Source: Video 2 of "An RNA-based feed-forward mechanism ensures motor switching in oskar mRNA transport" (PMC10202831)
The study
The authors ask how microtubule motors (dynein, minus-end-directed; kinesin-1, plus-end-directed) are controlled on oskar ribonucleoprotein particles (RNPs) in the fruit fly egg chamber, and what the double-stranded RNA-binding proteins Staufen and Egalitarian do in this.

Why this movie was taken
It is the Staufen-depleted (stau RNAi) sample, paired with a separate control RNAi movie. Cytoplasm was released from stage 9 oocytes onto a coverslip under oil and imaged ex vivo by TIRF microscopy at 25°C. Green: oskar-MS2 RNA bound by MCP-GFP, so spots are oskar RNPs and brightness reflects relative RNA content. Magenta: EB1-mCherry, marking growing microtubule plus ends. Single merged panel. The printed clock runs from 0.0 to 28.5 s; acquisition is stated as 20 frames/s, but the file has 320 frames (about 0.09 s apart by the clock). Scale bar 5 µm.

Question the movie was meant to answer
When Staufen is depleted, do oskar RNPs move in the extract, and what are the direction, speed, run length and brightness of any moving ones?

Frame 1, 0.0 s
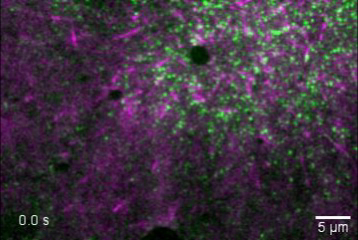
The system is cytoplasm freed from stage 9 oocytes, in which oskar RNPs can meet motors and microtubules outside the cell. From other work, dynein, recruited through Egalitarian and BicD, carries oskar from the nurse cells into the oocyte. Kinesin-1 then takes it along a weakly biased microtubule network to the posterior pole, where Oskar protein directs germ plasm assembly. Staufen is needed for that switch, and one possibility is that it restrains Egalitarian-linked dynein. Here Staufen is depleted, so the test is whether RNPs move, and whether they follow growing plus ends or run against them.

At the start, the extract holds many oskar RNPs of uneven MCP-GFP brightness, suggesting variable RNA content, although crowded neighbours may merge into one spot. They are dense in one part of the released cytoplasm and sparse elsewhere. EB1 forms short streaks in several orientations, consistent with growing plus ends on microtubules without a single shared alignment; their direction of growth needs later frames. Both labels are excluded from round bodies, probably yolk or lipid droplets. Some RNPs overlap EB1, but in so dense a field this does not establish attachment, and one frame cannot show transport.

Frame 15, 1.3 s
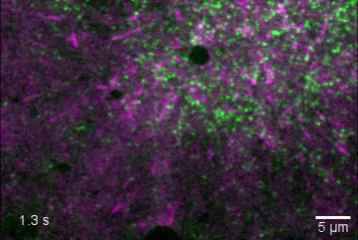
Some oskar RNPs are changing place within about a second, while others stay put, so the Staufen-depleted extract holds a mixture of mobile and stalled particles. The droplets and a bright RNP cluster near the large droplet barely shift, which argues against bulk flow. Many neighbouring RNPs rearrange, but they are too crowded for individual runs to be followed here.

The best hint of microtubule association is a short file of RNPs that becomes clear by about 0.7 s and persists to 1.3 s, with an EB1 patch at one end. RNPs probably sit along a microtubule behind its growing plus end, though a chance line-up remains possible. If so, movement away from that EB1 patch would be minus-end-directed, as expected for dynein, but I cannot tell which way these RNPs travel.

Most EB1 streaks keep their positions: at typical growth rates of tenths of a micrometre per second, plus ends would advance little. RNP speed, run length and any link between brightness and motility remain open.

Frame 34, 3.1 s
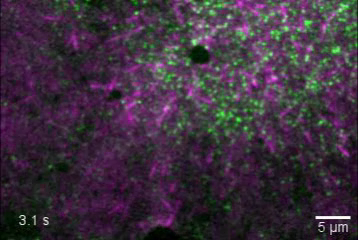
A single oskar RNP now makes a directed run without Staufen. In the RNP-poor cytoplasm well outside the dense zone, it sets off at about 1.7 s and by 3.1 s has covered about 3.5 µm, almost straight toward that zone, at roughly 2.4 µm/s. EB1 streaks meanwhile creep mostly away from the RNP-rich zone on all sides, at a few tenths of a micrometre per second, while the droplets stay fixed. The microtubules therefore form a roughly radial array with plus ends outward, and this RNP runs toward their minus ends, several times faster than plus ends grow. That is what dynein would do, although no motor is labelled. The RNP is only of average brightness, so it needs no unusually large RNA load.

Beyond the lower margin, a dimmer RNP that set off at about 0.8 s goes the other way, about 2 µm outward at roughly 1.4 µm/s, and stops at about 2.4 s. Plus-end-directed movement, perhaps by kinesin-1, thus also occurs.

Inside the dense zone, RNPs line up beside an EB1 streak below the large droplet around 1.9–2.2 s and loosen by 3.1 s, but crowding hides any individual run.

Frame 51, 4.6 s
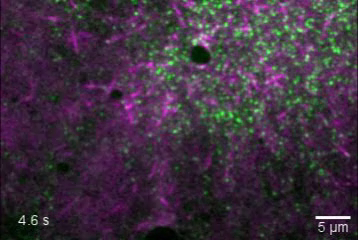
The running oskar RNP keeps going, so the same Staufen-depleted extract holds a fast, directed particle and stalled ones. It covers nearly 4 µm more toward the RNP-rich zone, still at about 2–2.5 µm/s, dimming for part of the way, probably as its track leaves and re-enters the shallow TIRF layer. Such a long, straight run toward the minus ends of a radial array fits processive dynein transport.

Brighter RNPs include clearly stalled ones: in the cluster below the large droplet, at least one very bright RNP holds its place for the full 1.5 s while dimmer neighbours come and go. High RNA content therefore does not guarantee movement; the bright RNP may lack active motors, be tethered, or sit where no microtubule passes. Nearby, a file of RNPs about 2 µm long becomes clear by 3.3 s, lasts to about 4.0 s and disperses; they probably share a microtubule, though none can be followed along it.

Plus ends keep growing outward at the periphery: the EB1 streak beside the small droplet reaches further from it. The streak at the lower edge of the RNP-rich area fades, so that plus end may have paused or left the TIRF layer. Outward growth prevails among the more central streaks too.

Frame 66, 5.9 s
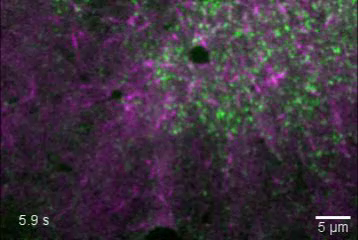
The directed run of a single oskar RNP ends at about 5.0 s, close to the edge of the RNP-rich zone, after about 8 µm at an average of 2.4 µm/s. It thus travelled from sparse cytoplasm toward the region where minus ends lie, which is how dynein could gather RNPs there; whether it stopped, detached or became lost among neighbours cannot be told.

Below and to one side of the central EB1 crossing, several RNPs form a straight file about 5 µm long. It is clear by 4.8 s and lasts to about 5.7 s while its spots change spacing. They may share a microtubule, but no RNP can be followed from end to end, so this file gives no direction or speed.

Stalling also persists. The very bright RNP in the cluster below the large droplet keeps its place, as does a moderately bright one touching EB1 signal, so overlap with EB1 does not ensure movement. In the central crossing EB1 persists, and a streak beside it creeps roughly half a micrometre outward, consistent with slow growth. The general dimming and merging of RNPs at 5.9 s is softening of the image, not loss of RNA.

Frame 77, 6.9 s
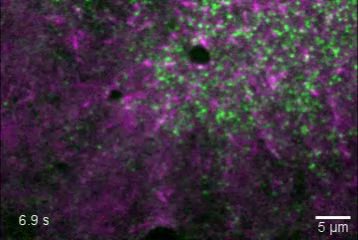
Over this second, the Staufen-depleted extract shows stalled oskar RNPs rather than directed transport. In the sparse cytoplasm above and beside the lowest droplet, an isolated RNP keeps its place; with no close neighbours to confuse it with, its identity is more secure than in the crowd. The very bright RNP below the large droplet also stays put while those around it change arrangement. Both are probably tethered or without an engaged motor.

Up and to one side of the large droplet, several RNPs form a row about 3 µm long by 6.6–6.9 s. They may share a microtubule, but none can be followed along it. Many RNPs seem to reappear from about 6.6 s as the image sharpens, so this is not evidence of arrival or RNA gain.

EB1 at the central crossing becomes more compact as one neighbouring streak fades, perhaps because that plus end paused. The streak below it, at the RNP-rich margin, persists without measurable advance. No run like the earlier inward one can be followed here, though the soft image would hide dim, fast particles.

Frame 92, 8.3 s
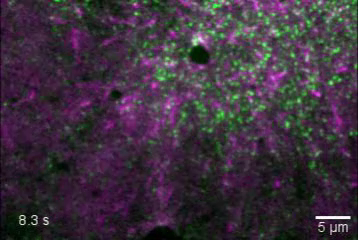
Two further oskar RNPs run inward while much of the population stays held. In the RNP-poor cytoplasm outward of the small droplet, a faint RNP sets off at about 7.0 s and moves about 3–3.5 µm toward the RNP-rich zone at roughly 2.2 µm/s, slowing near 8.3 s. At the far edge of the field, another covers 2–3 µm inward between about 6.8 and 7.6 s, at around 3 µm/s. With plus ends growing outward, both travel toward minus ends, repeating the earlier run and again fitting dynein. Neither is among the brightest RNPs.

To one side of the large droplet, a curved file of RNPs about 2 µm long is recognisable from about 7.1 s to 8.3 s without translating; its RNPs are probably stalled on a shared support, though chance crowding remains possible. The bright cluster below the large droplet also remains, but the isolated RNP near the lowest droplet is no longer distinct, so it may have left or moved out of the TIRF layer.

EB1 persists at the central crossing. The streak at the lower RNP margin fades, while the one at its outer side becomes brighter and more continuous, consistent with individual plus ends pausing or growing.

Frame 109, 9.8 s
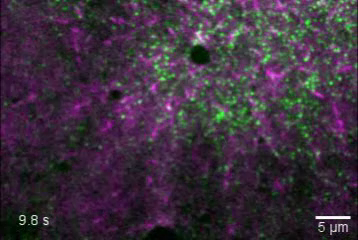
Plus ends keep growing outward at the edge of the RNP-rich cytoplasm while a subset of oskar RNPs stays stalled. At its outer side, the lower tip of the long EB1 streak advances roughly 0.5–0.7 µm, and a shorter streak nearby shifts about half a micrometre the same way. With the droplets fixed, this is probably polymerisation at roughly 0.3–0.5 µm/s. These two microtubules therefore support minus ends lying inward locally, but no RNP can be followed running along them.

The curved file to one side of the large droplet loosens and is reduced to its lower part, yet does not travel as a unit, so at least some of its RNPs are probably held. Below that droplet, an EB1 streak now lies against the bright RNP cluster, which stays put; proximity to a plus end does not evidently mobilise it. At the central crossing, EB1 concentrates at one end without clear advance. No new inward run like the earlier ones is traceable in this interval, and dimmer RNPs in the dense zone rearrange too fast to link.

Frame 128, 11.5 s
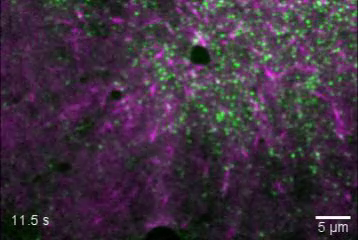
Plus ends are growing outward along much of the margin of the RNP-rich cytoplasm, as expected if minus ends lie inward there. The long EB1 streak at its outer side advances by nearly 1 µm at its lower tip, and two streaks along the lower margin extend outward by about 0.7–1 µm. With the droplets fixed, this fits polymerisation at about 0.4–0.6 µm/s.

Beside the central crossing, an EB1 arm that is faint at 9.8 s brightens along its length and by about 10.5 s forms a curve several micrometres long with the crossing. That is too much for one plus end to grow so quickly; more likely, several ends lie along a bundle, or an existing microtubule settled into the TIRF layer.

The bright oskar RNP cluster below the large droplet remains fixed, and a nearby single RNP holds its place from 10.7 to 11.5 s. Stalled particles thus persist without Staufen, even near growing microtubules. Other RNPs rearrange, but none gives a traceable inward run in this interval.

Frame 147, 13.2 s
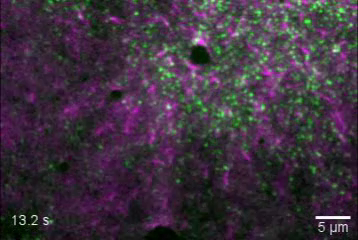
Oskar RNPs now show slow outward movement as well as stalling. Near the lower margin, between two EB1 streaks, one RNP creeps outward from about 12.0 s at roughly 0.7 µm/s, already about 0.9 µm by 13.2 s. It does not lie on an EB1 comet, so kinesin-1 on a microtubule is more likely than tip tracking. In the RNP-rich zone below the large droplet, another RNP probably slips 2 µm obliquely at nearly 2 µm/s between 11.7 and 13.0 s; crowding and its direction leave its polarity open.

The bright cluster below the large droplet loosens and loses brightness from about 12.3 s, but part of it still holds the same place at 13.2 s, so held RNPs can leave a group while others stay. An RNP pair above the central EB1 crossing and a cluster to its outer side stay in place until about 13.0 s.

The curved EB1 arm beside the crossing is still present at 12.7–13.0 s, its outer end lying farther out. Two streaks below the small droplet become clearer, oriented away from the RNP-rich cytoplasm, and a short one at its lower margin advances about half a micrometre outward. The neighbouring long streak instead shortens, so growth is not uniform.

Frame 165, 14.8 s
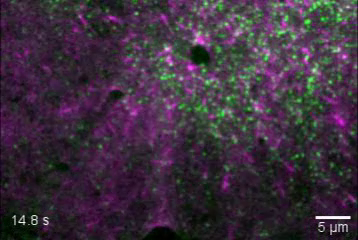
An oskar RNP now runs inward along the outer side of the field, the second long run in this Staufen-depleted extract. It enters from sparse cytoplasm beyond the outer EB1 streak at about 13.2 s and by 14.8 s has moved roughly 3.5 µm toward the RNP-rich zone, at about 2.3 µm/s, passing stationary RNPs on its way. Against outward-growing plus ends this is minus-end-directed, probably dynein. At the lower margin, by contrast, the slow RNP continues outward at about 0.7 µm/s, so movement in both directions coexists, with the inward run about three times faster.

Other RNPs stay held. Between the large droplet and the outer EB1 streak, an RNP abutting the lower end of a short EB1 streak stays there for the whole 1.6 s, and just below, RNPs form a compact file about 2 µm long that holds from about 14.3 s. They may share a microtubule, but how they arrived is not seen.

Plus ends behave individually. At the lower margin, one EB1 streak moves outward by about 0.7–0.8 µm, or roughly 0.5 µm/s. The long outer streak instead loses its lower tip, and the two streaks below the small droplet fade, suggesting paused growth, EB1 loss or departure from the TIRF layer.

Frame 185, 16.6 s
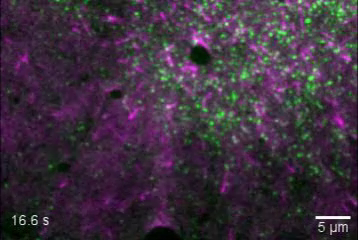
Without Staufen, directed inward runs continue beside groups of held oskar RNPs. The RNP on the outer side goes on toward the RNP-rich zone until about 15.9 s, completing about 6 µm at 2.3 µm/s. From about 15.3 s a faint RNP leaves the neighbourhood of the lowest droplet and moves obliquely inward at close to 3 µm/s, covering some 3–3.5 µm by 16.6 s. Both head toward the minus ends of the outward-growing array, as dynein would carry them. The slow outward RNP at the lower margin stops at about 15.5 s after roughly 2.6 µm.

The compact file between the large droplet and the outer EB1 streak stays in place through 16.6 s, over 2 s since it formed, while its spots shift in spacing and brightness, which strengthens the case for RNPs bound to a shared support. Below and to one side of the large droplet, another RNP pair is recognisable from about 15.5 s and remains, and a group beneath it becomes denser; how these RNPs came there is not seen.

At the lower margin, two EB1 streaks advance outward by about half a micrometre, or roughly 0.3 µm/s. The outer streak's lower tip barely moves.

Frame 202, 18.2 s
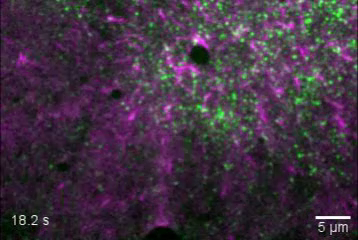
Without Staufen, oskar RNPs continue to collect in local groups, and the one traceable run ends. The faint RNP that left the neighbourhood of the lowest droplet keeps moving obliquely inward at close to 3 µm/s until about 17.0 s, about 4.5–5 µm in all.

The group below and to one side of the large droplet becomes denser and brighter from about 17.6 s and stays in place to 18.2 s; at its edge, a bright RNP settles beside the lower end of a short EB1 streak and remains there. These RNPs probably bind a shared support or enter the TIRF layer. Motor-driven delivery is possible, since inward runs would bring RNPs to this zone, but no arrival is seen here. Between this group and the droplet, a file of RNPs about 3 µm long, clear from about 17.6 s, extends from the EB1 arc and may mark a microtubule. A bright RNP farther to the side, held at first, is lost by about 17.2 s, so binding can be brief.

A neighbouring EB1 streak becomes longer and more continuous, pointing outward, consistent with growth or microtubules settling into the TIRF layer. The outer streak barely advances, and one at the lower margin fades.

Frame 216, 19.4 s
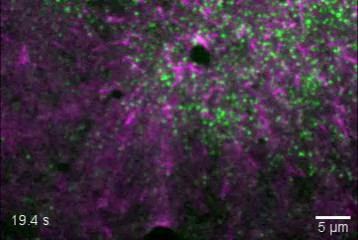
Plus ends keep growing away from the RNP-rich cytoplasm without Staufen, while oskar RNPs nearby stay held or line up only briefly. The EB1 streak below the small droplet advances outward by roughly half a micrometre. The outer streak and one between it and the large droplet become longer and thinner by at least 1 µm, rather much for single plus ends at the earlier growth rates, so several ends in a bundle, or lattice settling into the TIRF layer, probably contribute. The lower-margin streak I called fading is distinct again from 18.6 s, so its plus end had not simply stopped.

Far out in the sparse cytoplasm, an RNP that becomes distinct at about 18.6 s starts to move inward, but at less than 1 µm/s, much slower than the earlier inward runs.

The RNP group below and to one side of the large droplet stays put, as does another beside the short EB1 streak farther out. Below that second group, RNPs form a file about 3 µm long at 18.8–19.0 s that weakens by 19.4 s, and the file from the EB1 arc also disperses. Shared microtubules remain plausible, but these files give no direction or speed.

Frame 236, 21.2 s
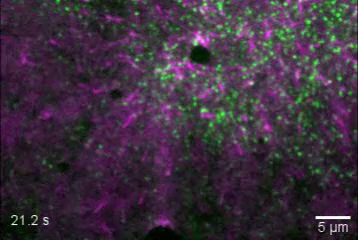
One oskar RNP can be followed through the sparse cytoplasm for this whole interval. It continues inward by about 1.4 µm, at roughly 0.8 µm/s, toward an RNP held beside an outlying droplet. With plus ends growing outward this is minus-end-directed, but slow; it may be dynein working against drag or an opposing motor.

Below the large droplet, a short EB1 streak becomes distinct by about 20.3 s against the persistent RNP group and holds to 21.2 s. The RNP at its inner end was already there at 19.4 s and does not move, so that EB1 change did not mobilise it. Nearer the droplet, RNP and EB1 signals overlap from about 20.3 s and shift by no more than half a micrometre, which could mean an RNP riding a growing plus end or chance overlap. A diagonal file of RNPs to one side of the droplet is clear only at 21.0–21.2 s and may mark a shared microtubule. The bright group beside the central crossing disperses after about 20.3 s, with no outgoing run.

In the EB1 streak between the droplet and the lower margin, signal concentrates at the outer tip, which supports outward growth there.

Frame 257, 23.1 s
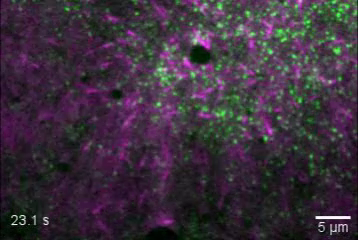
Plus-end growth continues outward while nearby oskar RNPs stay held, so without Staufen a growing microtubule tip and a stationary RNP can sit almost side by side. The EB1 streak between the large droplet and the lower margin lengthens, its outer tip advancing about 0.6–0.9 µm, or roughly 0.3–0.5 µm/s, in line with earlier growth estimates. Just beyond that tip, a bright RNP beside a tiny droplet stays fixed to 23.1 s as the tip draws closer; it may be stuck to the droplet or tethered on a microtubule.

The slow inward RNP in the sparse cytoplasm goes on until about 22.0 s, ending about 1 µm short of the RNP held beside the outlying droplet, after about 2.7 µm in all at roughly 0.8 µm/s.

Farther out, an RNP cluster reduces to one bright RNP by about 22.2 s, which then holds its place, as does an isolated RNP beside the large droplet. Bright particles are therefore still among the stalled ones. The group at the end of the short EB1 streak also persists, whereas the diagonal file disperses by about 21.9 s without a visible run.

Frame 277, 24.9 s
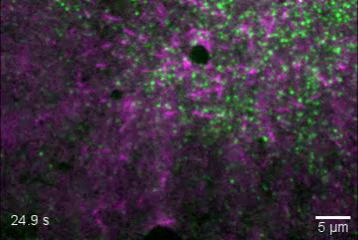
Without Staufen, several oskar RNPs stay firmly held even as a growing plus end passes close by. The EB1 streak between the large droplet and the lower margin keeps extending outward, its tip advancing about 0.8 µm, or roughly 0.4–0.5 µm/s. By 24.9 s it has drawn level with the RNP beside the tiny droplet, which does not move or ride along with it. That RNP is probably stuck to the droplet or bound elsewhere, not tracking the tip.

Farther out, two bright RNPs keep both their positions and their spacing throughout. This makes them among the clearest stalled particles so far, and again bright ones, whereas the RNPs that ran inward earlier were average or dim. The RNP at the end of the short EB1 streak holds until about 24.7 s and then weakens, while the dense group below and to one side of the large droplet loosens from about 24.3 s. Neither change leaves a visible outgoing run, so detachment or departure from the TIRF layer is as likely as transport. No clear new run can be followed in this interval.

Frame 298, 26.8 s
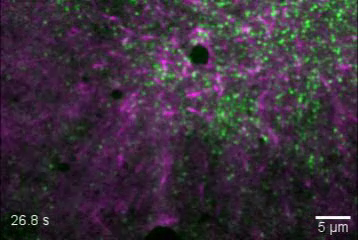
Without Staufen, growth of a microtubule past a stationary oskar RNP does not mobilise it. The EB1 streak between the large droplet and the lower margin pushes its tip about 0.6–0.8 µm farther outward, roughly 0.3–0.4 µm/s, and beyond the RNP beside the tiny droplet, which stays put and remains bright. Behind the tip, a curved EB1 arm about 7 µm long becomes clear by 25.6–25.8 s. One plus end could not grow that far so quickly, so this is probably several ends along a bundle, or microtubules settling into the TIRF layer.

In the far sparse cytoplasm, a particle with RNP signal moves steadily from about 25.6 s at roughly 1.1 µm/s, faster than plus ends grow. It travels across the radial array rather than along it, so its polarity cannot be assigned.

The two bright RNPs farther out still hold their positions and spacing, extending their stall to over 3 s. Below the large droplet, RNPs become denser from about 26.2–26.6 s. They may have bound a shared support, entered the TIRF layer or been delivered by motors, but no arrival is visible. Just outward of the droplet, RNP signal overlaps an EB1 patch that creeps about 0.7 µm outward; this could be tip association or chance.

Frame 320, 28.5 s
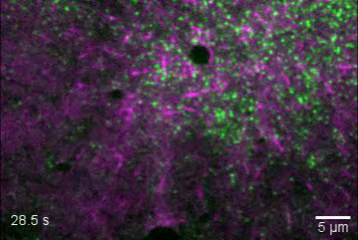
Plus-end growth continues to the end of the recording, while oskar RNPs without Staufen remain partly held, partly moving and partly too crowded to follow. The EB1 streak between the large droplet and the lower margin extends its tip roughly another 1 µm outward, near 0.6 µm/s, while EB1 along its shaft persists, probably as a bundle with several ends. The RNP beside the tiny droplet disappears abruptly at about 27.1 s without a visible run, so it probably detached or left the TIRF layer. The particle crossing the far sparse cytoplasm stops near 27.8 s after about 2.5 µm. The bright RNPs farther out stay, and a bright group below the large droplet is fixed from about 27.8 s.

Stalled particles are the easiest to recognise in a dense field, and clean runs show only in sparse cytoplasm, so neither gives the true moving fraction. The runs I could follow at 2 µm/s or more along the array went inward, toward minus ends, with slower ones going either way. This agrees with dynein being active on some RNPs without Staufen, as expected if Staufen normally displaces Egalitarian (PMC10948360), but a frequency needs single-particle tracking against the control.

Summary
In the intact oocyte, from other work, dynein brings oskar RNPs in and kinesin-1 then carries them to the posterior pole; Staufen inactivates dynein by displacing Egalitarian (PMC10948360). In this Staufen-depleted extract, EB1-marked plus ends grow outward on nearly all sides of the RNP-rich zone (about three quarters or more of measurable movements, 0.0 to 28.5 s) at roughly 0.3–0.6 µm/s, while droplets stay fixed. The microtubules thus form a rough aster with minus ends among the RNPs. Single RNPs run inward through the sparse cytoplasm: about 8 µm at 1.7–5.0 s, about 3 µm each at 6.8–7.6 and 7.0–8.6 s, 6 µm at 13.2–15.9 s, and 4.5–5 µm at 15.3–17.0 s. Slower movements go either way. Many others are held: the bright cluster loosens from about 12.3 s but keeps its place, a compact file lasts from 14.3 to 16.6 s, and two bright RNPs stay from about 23 s to the end. A growing end passes a stationary RNP at 24.9–26.8 s without visibly mobilising it.

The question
Largely yes for the few RNPs that can be followed. RNPs move without Staufen, and the fast runs along the array (about 2.2–3 µm/s, lengths about 2.5–8 µm) go toward minus ends, as dynein would take them. Plus-end-directed runs also occur, shorter and slower (about 1.4 µm/s at 0.8–2.4 s, 0.7 µm/s at 12.0–15.5 s), and one inward run is slow (0.8 µm/s, 18.6–22.0 s). One particle moves across the array at 25.6–27.8 s and one oblique run lies in the crowd (11.7–13.0 s); neither gives a polarity. The moving RNPs seen in sparse cytoplasm are of average or low brightness, while the brightest RNPs recognised are stalled. In the control movie the runs that stand out are mostly slower, around 0.5–1.4 µm/s, which agrees with more dynein activity after Staufen loss. The sample is small and comes from sparse cytoplasm, so the moving fraction and bias in the dense zone remain unknown. That needs full-rate single-particle tracking of both samples.

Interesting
1. EB1, often with RNP signal, persists at one edge of the large droplet, and EB1 also persists beside the lowest droplet (0.0, 6.9, 13.2, 21.2, 28.5 s). Droplets might trap plus ends or bind the label. The persistence is fairly clear, its cause unknown. Test: label tubulin and droplets, and compare EB1-mCherry with mCherry alone.

2. The RNP-rich zone sits at the centre of the outward-growing array, and the fast runs lead toward it. Dynein may therefore gather or keep RNPs there, but uneven release of cytoplasm and slow diffusion could also set the boundary, which hardly changes in 28.5 s. Confidence in the polarity is good, in active gathering low to moderate. Test: inhibit dynein or depolymerise microtubules, and see whether RNPs spread.

3. EB1 arms several micrometres long brighten along their length (9.8–11.5 s; clear again by 25.6–25.8 s), too fast for one end to grow. Bundles, or microtubules moving in and out of the TIRF layer, are likely; confidence is moderate. Test: image labelled tubulin with EB1 at varied TIRF depths.

